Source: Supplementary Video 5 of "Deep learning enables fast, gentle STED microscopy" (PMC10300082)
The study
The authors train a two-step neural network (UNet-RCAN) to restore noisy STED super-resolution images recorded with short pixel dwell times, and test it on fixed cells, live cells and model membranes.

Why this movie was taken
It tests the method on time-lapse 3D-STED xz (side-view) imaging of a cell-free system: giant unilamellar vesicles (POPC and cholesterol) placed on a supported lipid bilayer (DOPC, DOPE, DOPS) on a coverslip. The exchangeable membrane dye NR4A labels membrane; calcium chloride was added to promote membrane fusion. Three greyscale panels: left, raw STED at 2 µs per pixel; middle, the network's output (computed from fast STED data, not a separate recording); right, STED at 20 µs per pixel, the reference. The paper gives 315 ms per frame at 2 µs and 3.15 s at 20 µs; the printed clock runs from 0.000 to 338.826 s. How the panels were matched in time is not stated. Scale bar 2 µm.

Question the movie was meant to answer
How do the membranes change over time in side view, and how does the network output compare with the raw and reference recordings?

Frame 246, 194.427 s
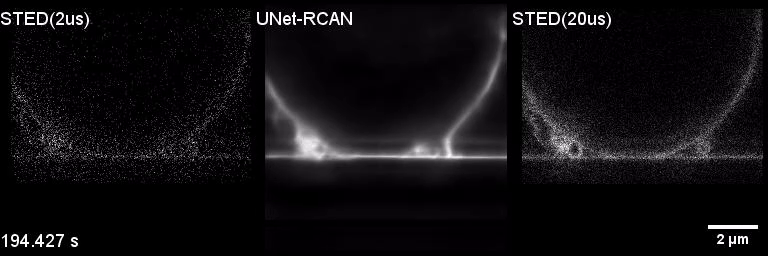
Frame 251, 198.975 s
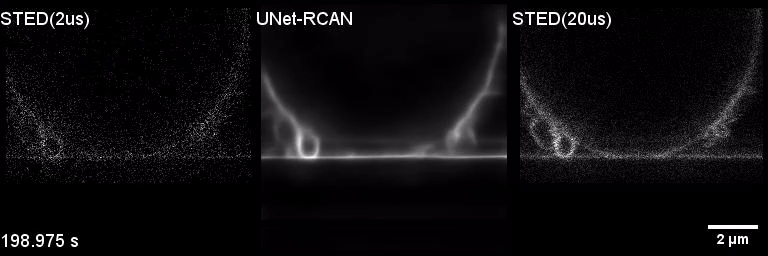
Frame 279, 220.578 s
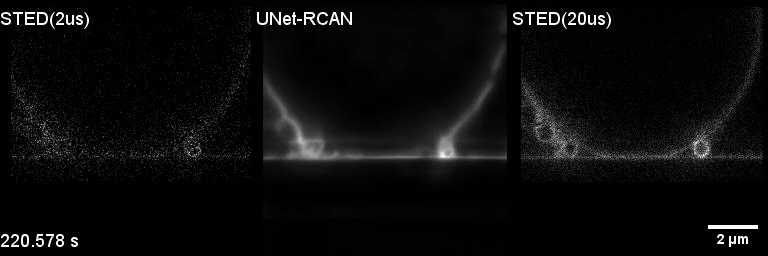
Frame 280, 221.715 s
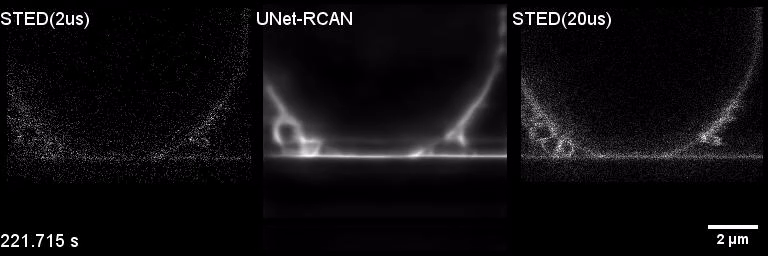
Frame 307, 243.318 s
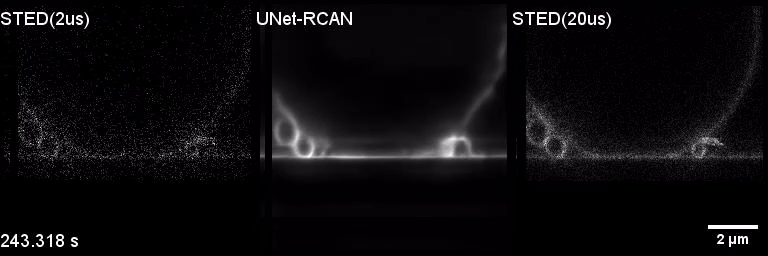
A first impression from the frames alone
A long-docked vesicle starts to spread late, and losing about 1-2% of its volume would be enough. Seen: until about 170 s the walls meet the bilayer almost tangentially. After that a flat contact grows to about 2, 3 and then 5 µm, with an angle of 40-50°, while no open fusion neck appears. Geometry: a 4.9 µm sphere flattened to a 5 µm wide contact at constant radius loses a cap about 0.7 µm high, which is about 1.4% of its volume and 0.5% of its area. Slight deflation (osmotic shift from added calcium, evaporation, a small leak) could therefore drive the change without a large gain in adhesion. Spreading after minutes of near-point contact is not explained by the background. Main alternative: an off-centre section drifting inward through an already flattened vesicle would also change from tangential to angled, but its radius should then grow from about 4.2 to 4.9 µm. The notes report a steady radius, which disfavours this. However, the frames are shifted during registration, so the stage drifts, and motion out of the plane is not corrected.

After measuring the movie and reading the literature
One giant vesicle sinks and flattens late
In the one vesicle filmed, a near-point contact that lasted minutes really did widen to about 5 µm as the vesicle sank onto the membrane below, but the movie cannot tell whether sticking, merging or slight volume loss drove it.

First, what cannot be settled: there is one vesicle, no calcium-free control and no marker of lipid or content mixing. The cause of the change is therefore untested. The bright contact rim, which would favour merging, is significant in 8 of 11 time windows on each side of the reference recording but in none of 11 in the noisier raw panel.

What is seen is solid for this one vesicle. After a long near-point contact it sinks and flattens. Its radius is about the same early and late (4.88 and 4.87 µm) while its centre drops from 4.97 to 4.25 µm above the bilayer and the contact chord reaches 4.8 µm. Edges along the bilayer, measured separately, part from 1.7 to 5.1 µm. The raw panel gives the same sinking. Mid-movie radii wander by 2-3%, more than the formal error.

Drift of the optical section was the first reader's main doubt. It fails two tests. Drift would enlarge the radius at fixed centre height; the reverse is found. And for any vesicle symmetric about a vertical axis, drift cannot change how the squared half-width rises with height, yet that slope changes in both panels. Synthetic drift and sinking were both recovered correctly.

The volume-loss sum is right but unnecessary: 1.16% of volume at fixed radius, or 0.37% more area at fixed volume, gives the same shape. The measurement cannot separate them. The quoted 40-50° is an average wall slope; the contact angle is 29°. The early state may be hovering about 0.1 µm up.

What the reader missed is a brightness sequence. The contact middle rises from 1.2 to 1.5 times bare bilayer before widening, then drops to about 1.2 near frame 220, in both panels. Docking followed by lipid merging fits this best, and the predecessor paper reports these steps for the same ingredients. Against it, the outer-leaflet dye should leave a hemifused zone darker than seen, excess signal lies 50-75 nm above the bilayer late on, the vesicle wall dims unevenly, and neither simple image model fits. Spreading by adhesion alone is nearly as likely.

The source paper calls the event fusion dynamics and shows the wider contact in Fig. 3h without measuring it; its supplement adds only settings. Delayed patch growth is established theory and large hemifusion diaphragms are already described, by citation. The clock conflicts with the stated exposure, so speeds are unreliable. This is a well-measured case of a known process.

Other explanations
1. Adhesion spreading without lipid merger, with dye lost from the tight contact or a thin water layer trapped inside an adhering rim. For: residual 1.2x signal; excess 50-75 nm above the bilayer. Against: wall dimming (non-uniform) and known fusion in this system. Two-layer fits were unstable (37-130 nm), so untested. About 40%.
2. Deflation as the driver (first reader). Its sum is right: -1.16% volume at constant radius. But constant volume needs only +0.37% area, and constant area -0.56% volume. Final measured volume change is -1.5±1.8% by bootstrap, with windows from -6 to +8%, so neither shown nor excluded; it could also act together with adhesion. It does not explain brightening then dimming. As main cause about 12%.
3. Section drifting through an already flattened vesicle. The first reader's refutation test was run and drift failed: r should rise 4.2 to 4.9 with h fixed; instead r is about steady and h falls about 0.7 µm. Second test, valid for any vesicle that is a surface of revolution about a vertical axis: sectional half-width squared may shift by a constant under drift, but its slope with height cannot change. The slope-derived h falls from about 4.6 to 3.9 µm (reference) and 4.7 to 4.0 (raw, one outlying window at 4.45). Its absolute h is ~0.3 µm below the circle's, so the wall is not a perfect circle. About 2%.
4. Registration/repeated frames. Heights are measured from the bilayer and repeats removed. About 1%.

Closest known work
Nearest opened: PMC8651516. Same: vesicle and bilayer lipids, NR4A, 10 mM calcium, side view; contact, docked hemifusion with lipid exchange, full fusion. Differs: its giant-vesicle movie is confocal; no contact-width, sinking or volume measurement in the text read (figure and video not viewed). Left as new: only the measured sinking at steady radius, and the brighten-then-dim contact, in one vesicle.
PMC2715897 (opened, passages): theory of a delayed, nucleated, then growing adhesion patch on supported bilayers, citing earlier spreading experiments. Same delay-then-growth; SNARE proteins instead of calcium.
PMC8203622 (opened, passages): tight docking as a metastable step, enhanced by calcium; SNARE vesicle pairs.
PMC5374201 (opened, passages): says protein-free hemifusion diaphragms have been visualised in giant vesicles, citing Nikolaus 2010, 'Direct visualization of large and protein-free hemifusion diaphragms'. That paper is the key precedent but could not be opened.
PMC13507246 (opened, passages): calcium fusion of giant vesicles; cholesterol said to stabilise hemifusion-like states.
PMC7615193 (abstract opening only): tension favours diaphragm expansion.

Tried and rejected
First circle fit was biased by image-edge points and side vesicles; redone with masks, robust loss and bootstrap. Right-wall-only fits are ill-conditioned. Two-layer z fits unstable. Forward model fits neither extreme. The first rim figure (about 1.5-1.7x in all late windows) was too strong: with local background and bootstrap the rim is lower and fails in the raw panel. Noise correlation did not settle the frame time. Nikolaus 2010 not available.

